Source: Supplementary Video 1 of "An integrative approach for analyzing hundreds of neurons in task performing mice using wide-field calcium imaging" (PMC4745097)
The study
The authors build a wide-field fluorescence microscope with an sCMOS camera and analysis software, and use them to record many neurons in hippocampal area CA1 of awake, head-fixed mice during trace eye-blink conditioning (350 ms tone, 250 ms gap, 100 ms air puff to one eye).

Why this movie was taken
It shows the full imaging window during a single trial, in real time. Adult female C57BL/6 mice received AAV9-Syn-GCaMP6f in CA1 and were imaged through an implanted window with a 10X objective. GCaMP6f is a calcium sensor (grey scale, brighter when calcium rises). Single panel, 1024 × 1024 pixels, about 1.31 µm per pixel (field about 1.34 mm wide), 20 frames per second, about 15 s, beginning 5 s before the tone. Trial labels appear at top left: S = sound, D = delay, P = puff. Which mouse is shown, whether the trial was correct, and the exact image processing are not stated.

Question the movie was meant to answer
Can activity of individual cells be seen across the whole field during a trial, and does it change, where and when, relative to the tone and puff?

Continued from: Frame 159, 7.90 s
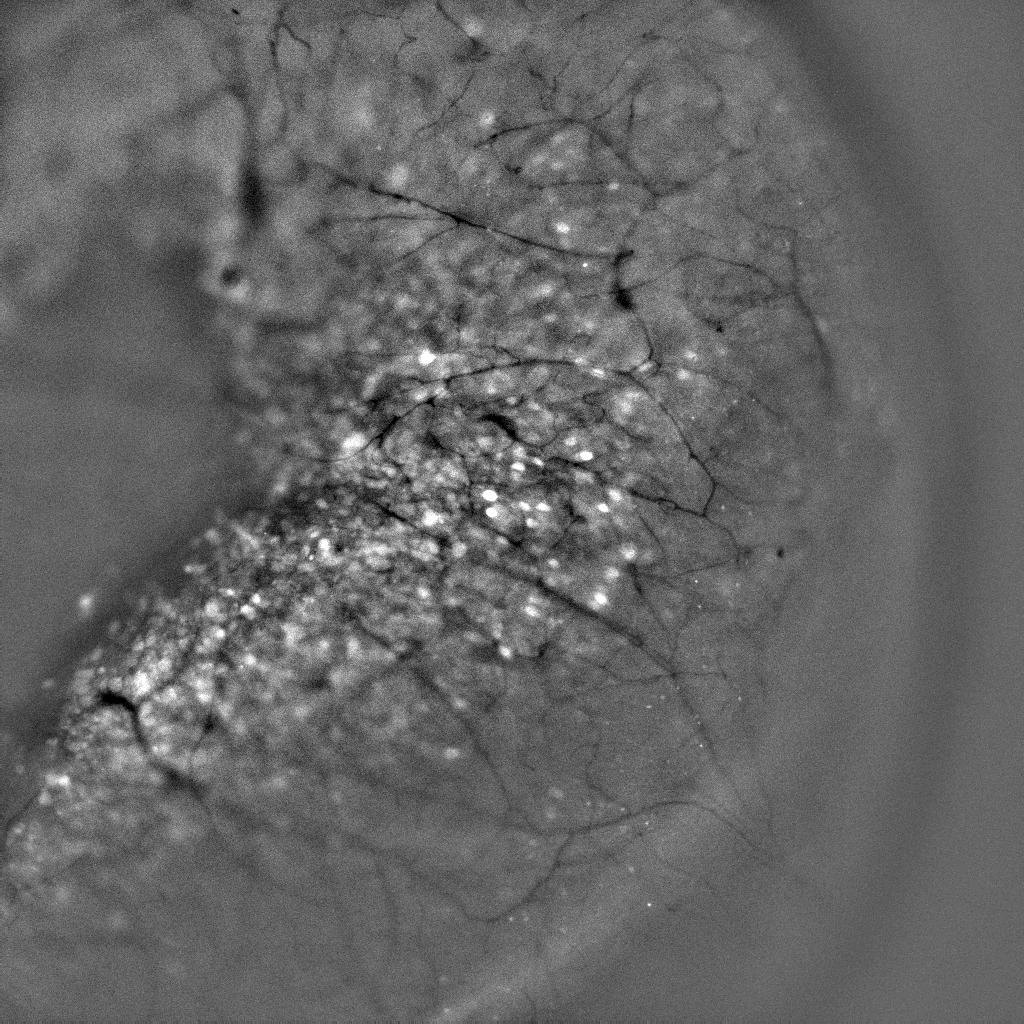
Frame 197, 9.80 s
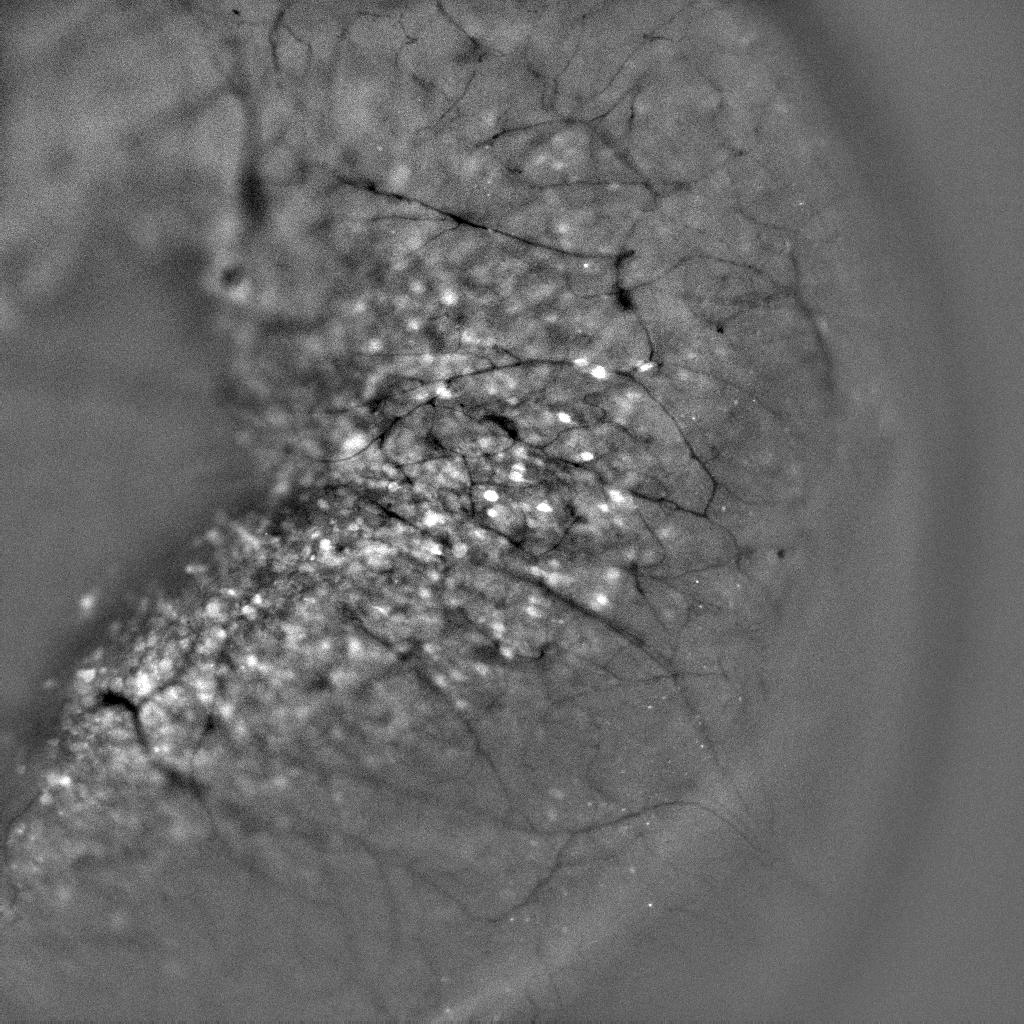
CA1 keeps generating activity of its own well after the puff, first in a small local group and then in a scattered burst. The few adjacent neurons at the far end of the arching vessel, just starting at 7.90 s, are strongly bright by 8.20-8.40 s. Most remain bright through 9.80 s, longer than GCaMP6f should need to clear one brief burst, so they probably keep firing or fire repeatedly. The cell that lit up above that vessel fades only slowly, keeping more than half its signal 1.9 s later, which also suggests a strong or repeated burst. Much of the tone-period cluster continues to dim.

Between 9.50 and 9.80 s, scattered somata above the arching vessel, one below it and several in the denser band brighten together. A few lie in the region of the earlier cluster, so cells there can probably be re-engaged without the stimuli. This event comes about four seconds after the puff. With little rise in haze so far, it resembles the scattered ensemble near 3.80 s more than the broad pre-tone volley, suggesting another shared internal input, though movement or arousal could also drive it. Many neighbours stay steady, which argues against a focus shift alone.

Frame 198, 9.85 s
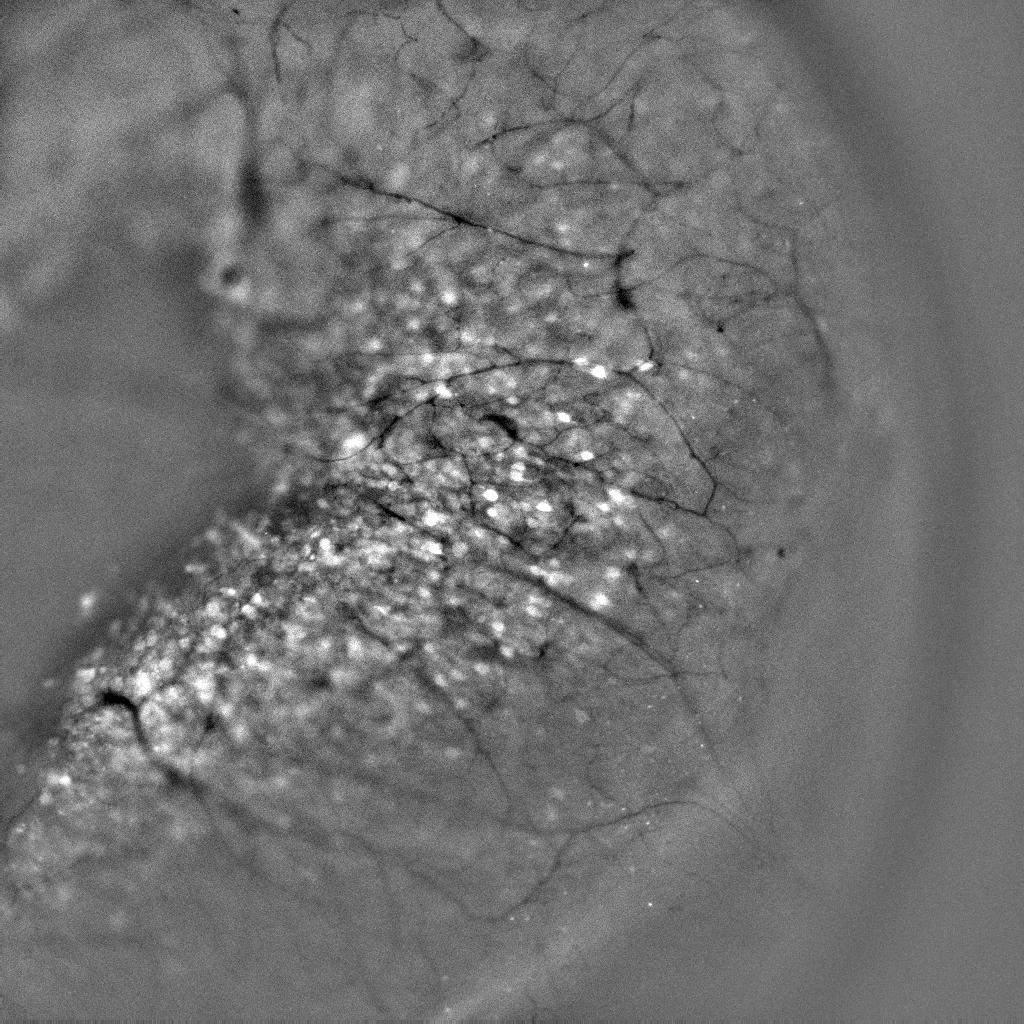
CA1 begins a broader recruitment in this 50 ms step, on top of the scattered burst at 9.80 s. Haze and blurred somata brighten together along and below the lower edge of the dense band, through mid-band and around the arching vessel. The gains are small in each place, as expected while GCaMP6f is only partway through its rise, but their simultaneity over so wide an area fits the onset of a shared excitatory drive. The pre-tone volley started the same way, with haze in the lower band ahead of sharp somata.

The whole view also lightens evenly, outside the labelled tissue too, so only the additional gain within the band counts as evidence of local calcium. The darker look of vessels below the band fits blood shadowing brighter tissue, as in that earlier volley, though a slight depth shift is not excluded. Somata along the arching vessel that were already bright change little, partly because they are near the display limit. Continued growth in separate cells would confirm the volley.

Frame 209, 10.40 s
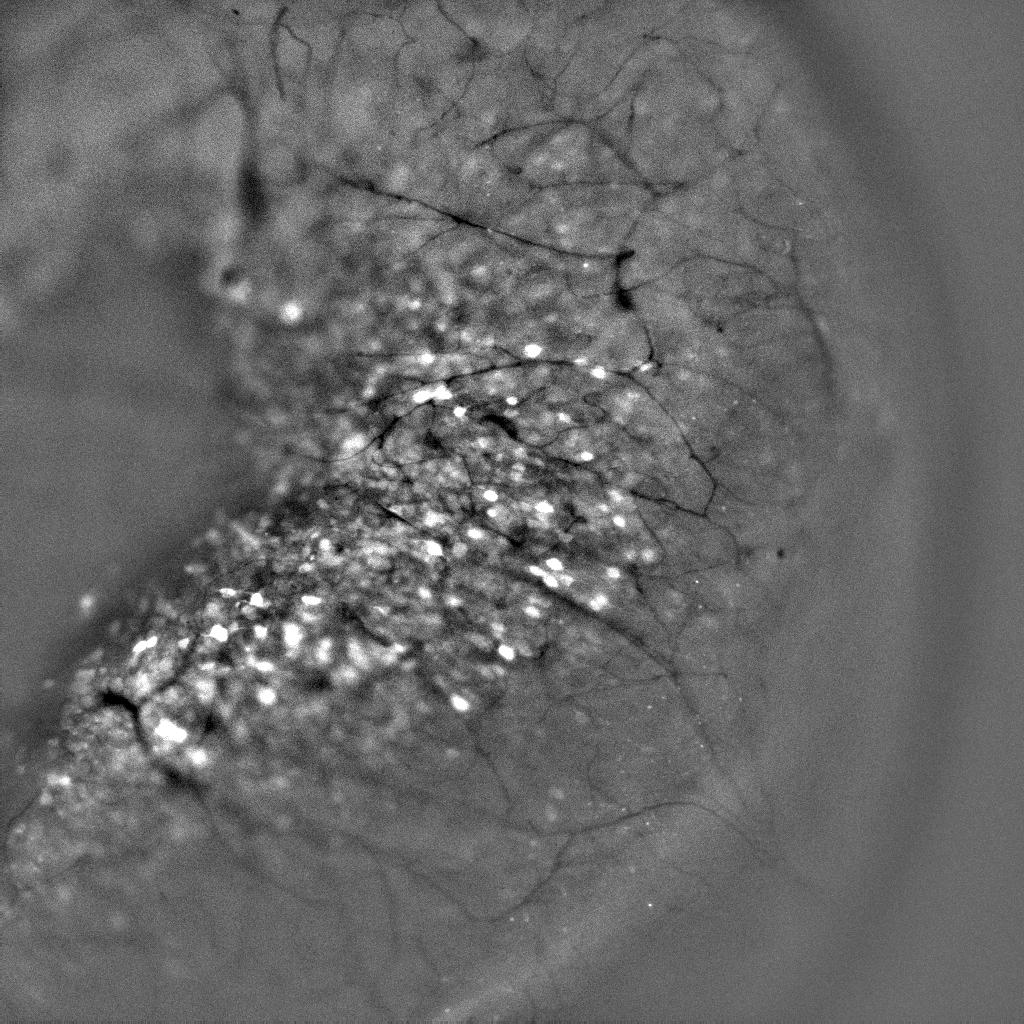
CA1 fires a second broad population volley more than four seconds after the puff, about as large as the pre-tone one, and it soon narrows to selected neurons. The haze and blurred somata along the dense band and its lower edge, already gaining at 9.85 s, peak by about 9.95-10.00 s. Sharp somata stand out by 10.05-10.10 s around the long straight vessel, along the lower edge and near the arching vessel. Very bright somata on the arching vessel and at the lower edge, which had been fading for several seconds, jump up again, so their lasting brightness reflects repeated firing and not only abundant sensor.

By 10.40 s the haze has weakened while many somata stay bright, some still gaining, including cells beside the forked vessel. One isolated neuron beyond the band's upper end joins late, rising steadily from about 10.10 s. Probably the shared drive is fading while selected cells fire longer bursts and inhibition restrains the rest. The layout resembles the pre-tone volley, which favours a recurring internal or arousal-related input over a direct response to the stimuli. Several cells from the 9.80 s burst dim, so the active ensemble is also shifting.

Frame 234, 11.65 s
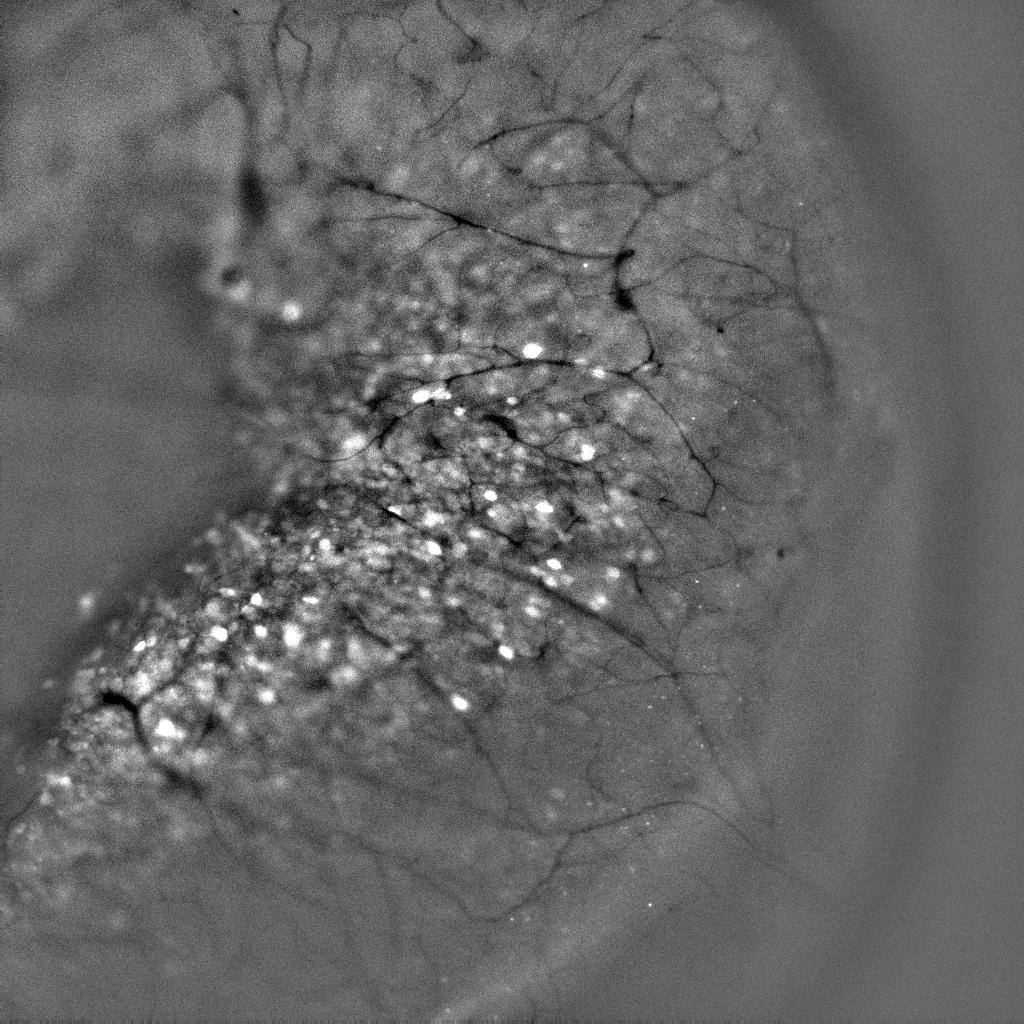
CA1 recovers from the late volley as calcium is cleared, much as it did after the pre-tone event. From 10.40 s, somata along the lower edge of the dense band, near the forked vessel and around the long straight vessel fade over more than a second, and merged patches resolve into single cells. The isolated neuron beyond the band's upper end stays at its peak until about 11 s and is only partly down by 11.65 s, which fits a strong or repeated burst better than a short one. Several somata, including one on the arching vessel and some along or below the lower edge, hardly change. They jumped during the volley and now sit near the display limit, so slow decay or continued firing could be hidden.

The decline is not uniform. A neuron beside the short dark vessel segment, rising gradually since the volley began, is bright by 10.60 s and peaks near 10.9 s. Another, below the far part of the arching vessel, rises from about 10.5 s to its peak near 10.9 s. Sparse, separate firing therefore probably continues as the shared drive fades.

Several fine vessels change sharpness, so a depth shift may exaggerate some dimming, but it poorly explains such different changes in neighbouring cells.

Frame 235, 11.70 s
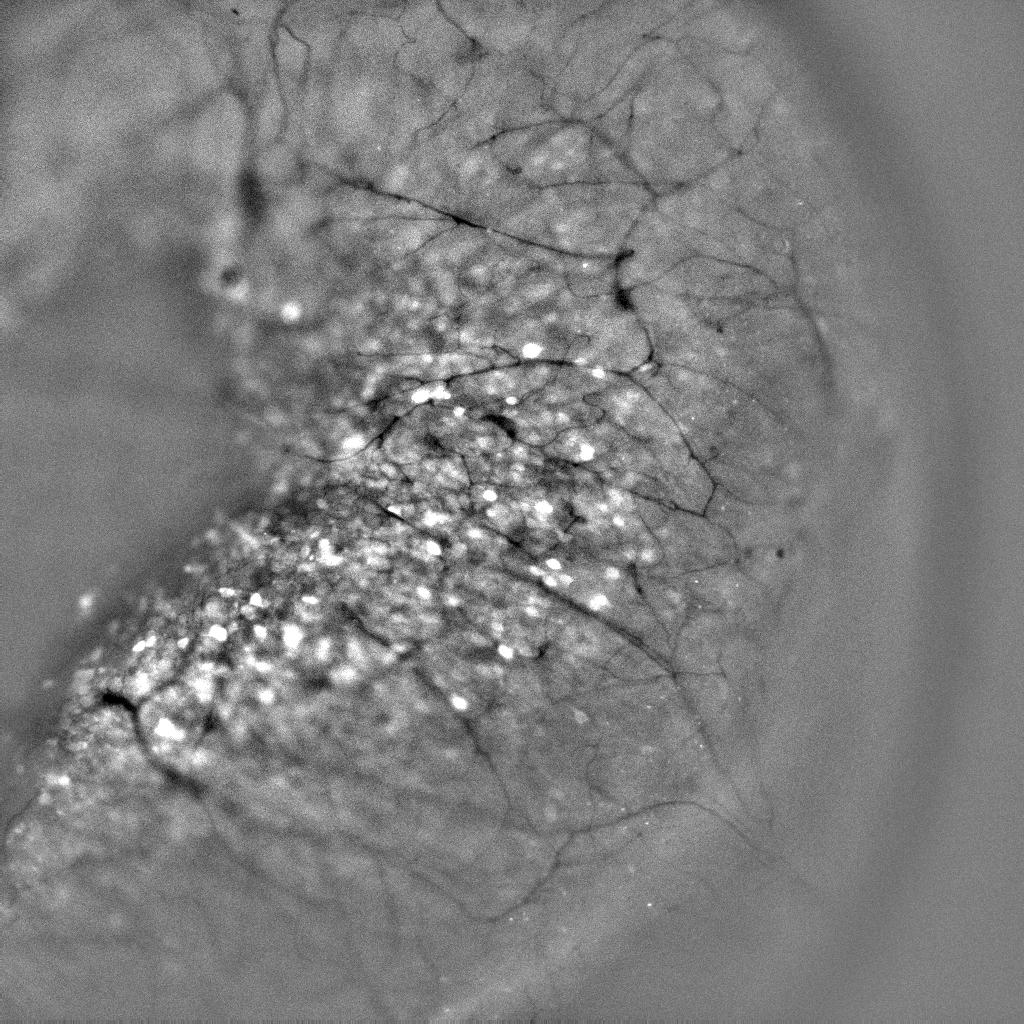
CA1 starts another shared recruitment as the late volley dies away, although a single 50 ms step leaves its extent provisional. Neurons brighten at once along the dense band, most clearly somata and haze near the forked vessel and along and below the lower edge. GCaMP6f can begin to rise this fast but not reach its peak, so modest, widespread gains fit the onset of a common excitatory drive. The earlier volleys began similarly, with haze and blurred cells in this region, again without a stimulus label. The brightest cells near the arching vessel hardly change because they are at the display limit.

The whole view also lightens sharply and evenly, outside the labelled tissue too. That part is not local calcium, though as it accompanied the earlier volleys it may be their summed fluorescence spread by scattering or processing. Vessel segments below the band darken as they did in those volleys, which fits blood shadowing brighter tissue better than a chance depth shift. One isolated, angular cell below the band emerges in the same step; it also brightened in both earlier volleys, so it probably fires with them.

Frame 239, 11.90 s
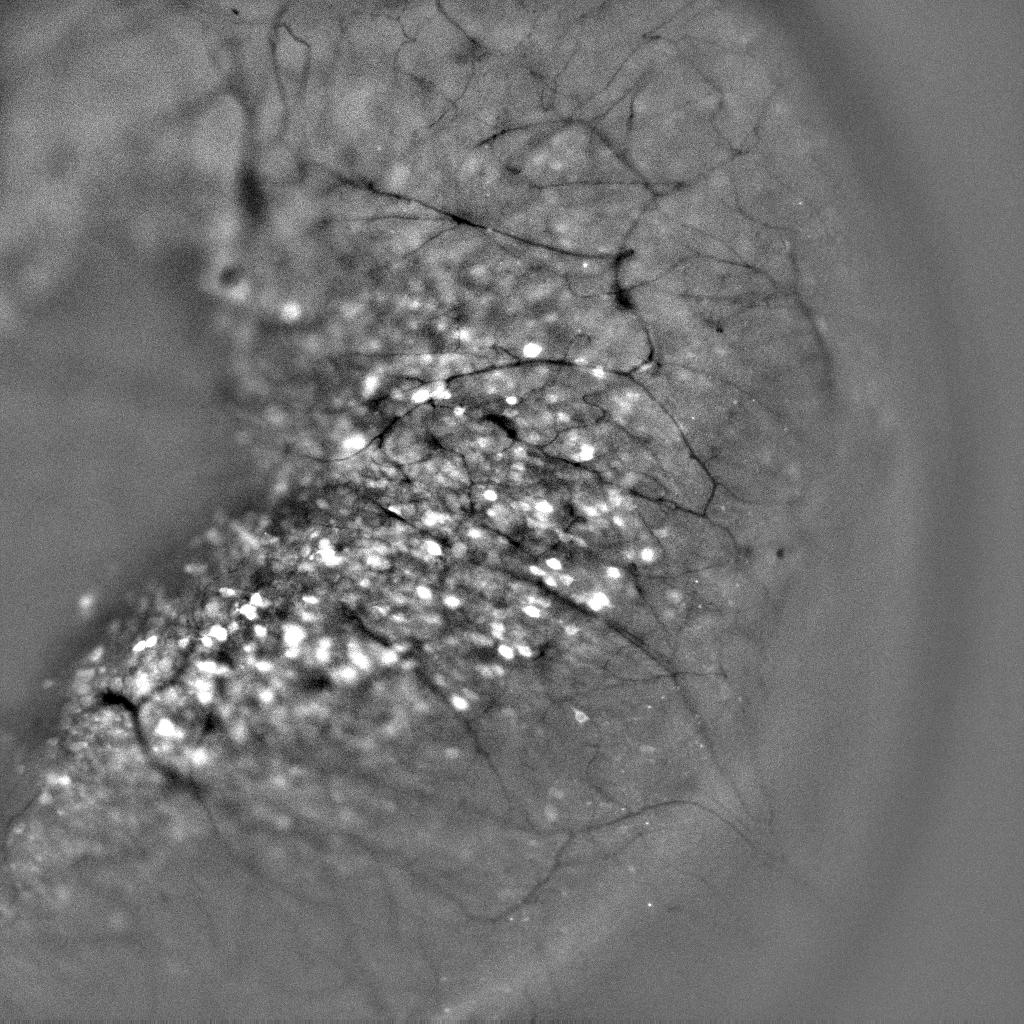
CA1 is in a third broad population volley, about six seconds after the puff: the gains that appeared at 11.70 s keep growing in separate cells. By 11.75 s somata brighten along the lower edge of the dense band, and by 11.80 s sharp somata stand out around the long straight vessel, including one beyond its upper side that was faint before. From 11.85 to 11.90 s most gains slow. The sensor's rise probably smears a much briefer shared drive.

Neurons near the forked vessel and lower edge take part again, as in earlier volleys, so a recurring internal or arousal-related input remains the likeliest cause. Haze along and beyond the band weakens as somata stay bright, fitting selective bursting, though background filtering may contribute.

The isolated cell below the band nearly doubles its rise by 11.80 s, in step with the volley, which makes firing more plausible than focus alone. The even lightening of the whole view is already fading while sharp somata still gain above their surroundings, so a field-wide brightness change does not account for them. Somata near the arching vessel that seem steady are mostly at the display limit and give no evidence either way.

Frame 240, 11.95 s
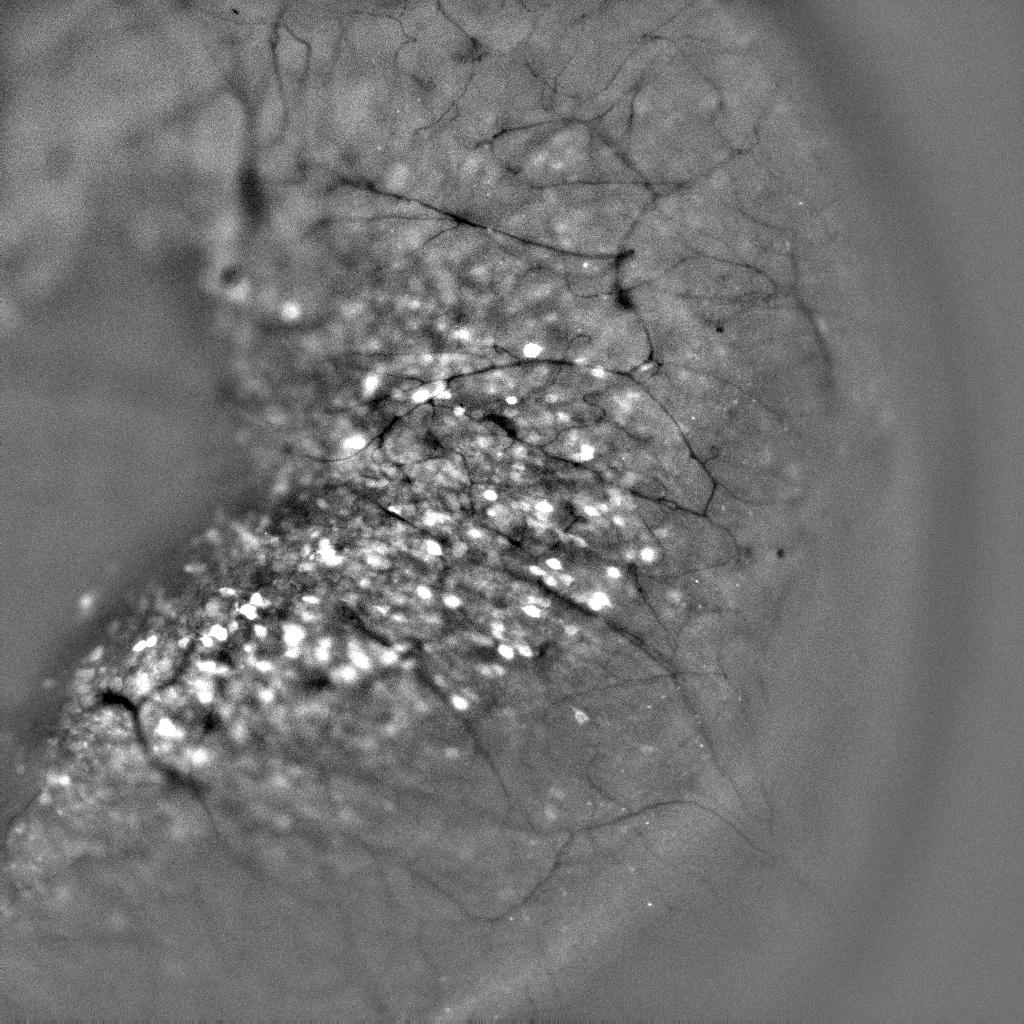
CA1 holds the plateau of its third volley, and no neuron convincingly starts or stops firing in this 50 ms step. Somata around the long straight vessel, along the lower edge of the dense band and near the forked vessel keep nearly the same brightness, so the recruitment that was slowing by 11.90 s has now levelled off. In these cells calcium entry and removal are probably close to balance, or the slow sensor is still near its peak after spiking has ended; the fluorescence cannot separate these. The isolated cell below the band also stays bright.

The clearer changes are confined to fine vessels, where short stretches darken or fade while the cells and haze around them stay still. Red cells passing unevenly through capillaries fit this better than a depth shift, which should alter nearby tissue too, or a change in calibre, which would be slower. Such flow changes need not alter the apparent activity of neighbouring cells.

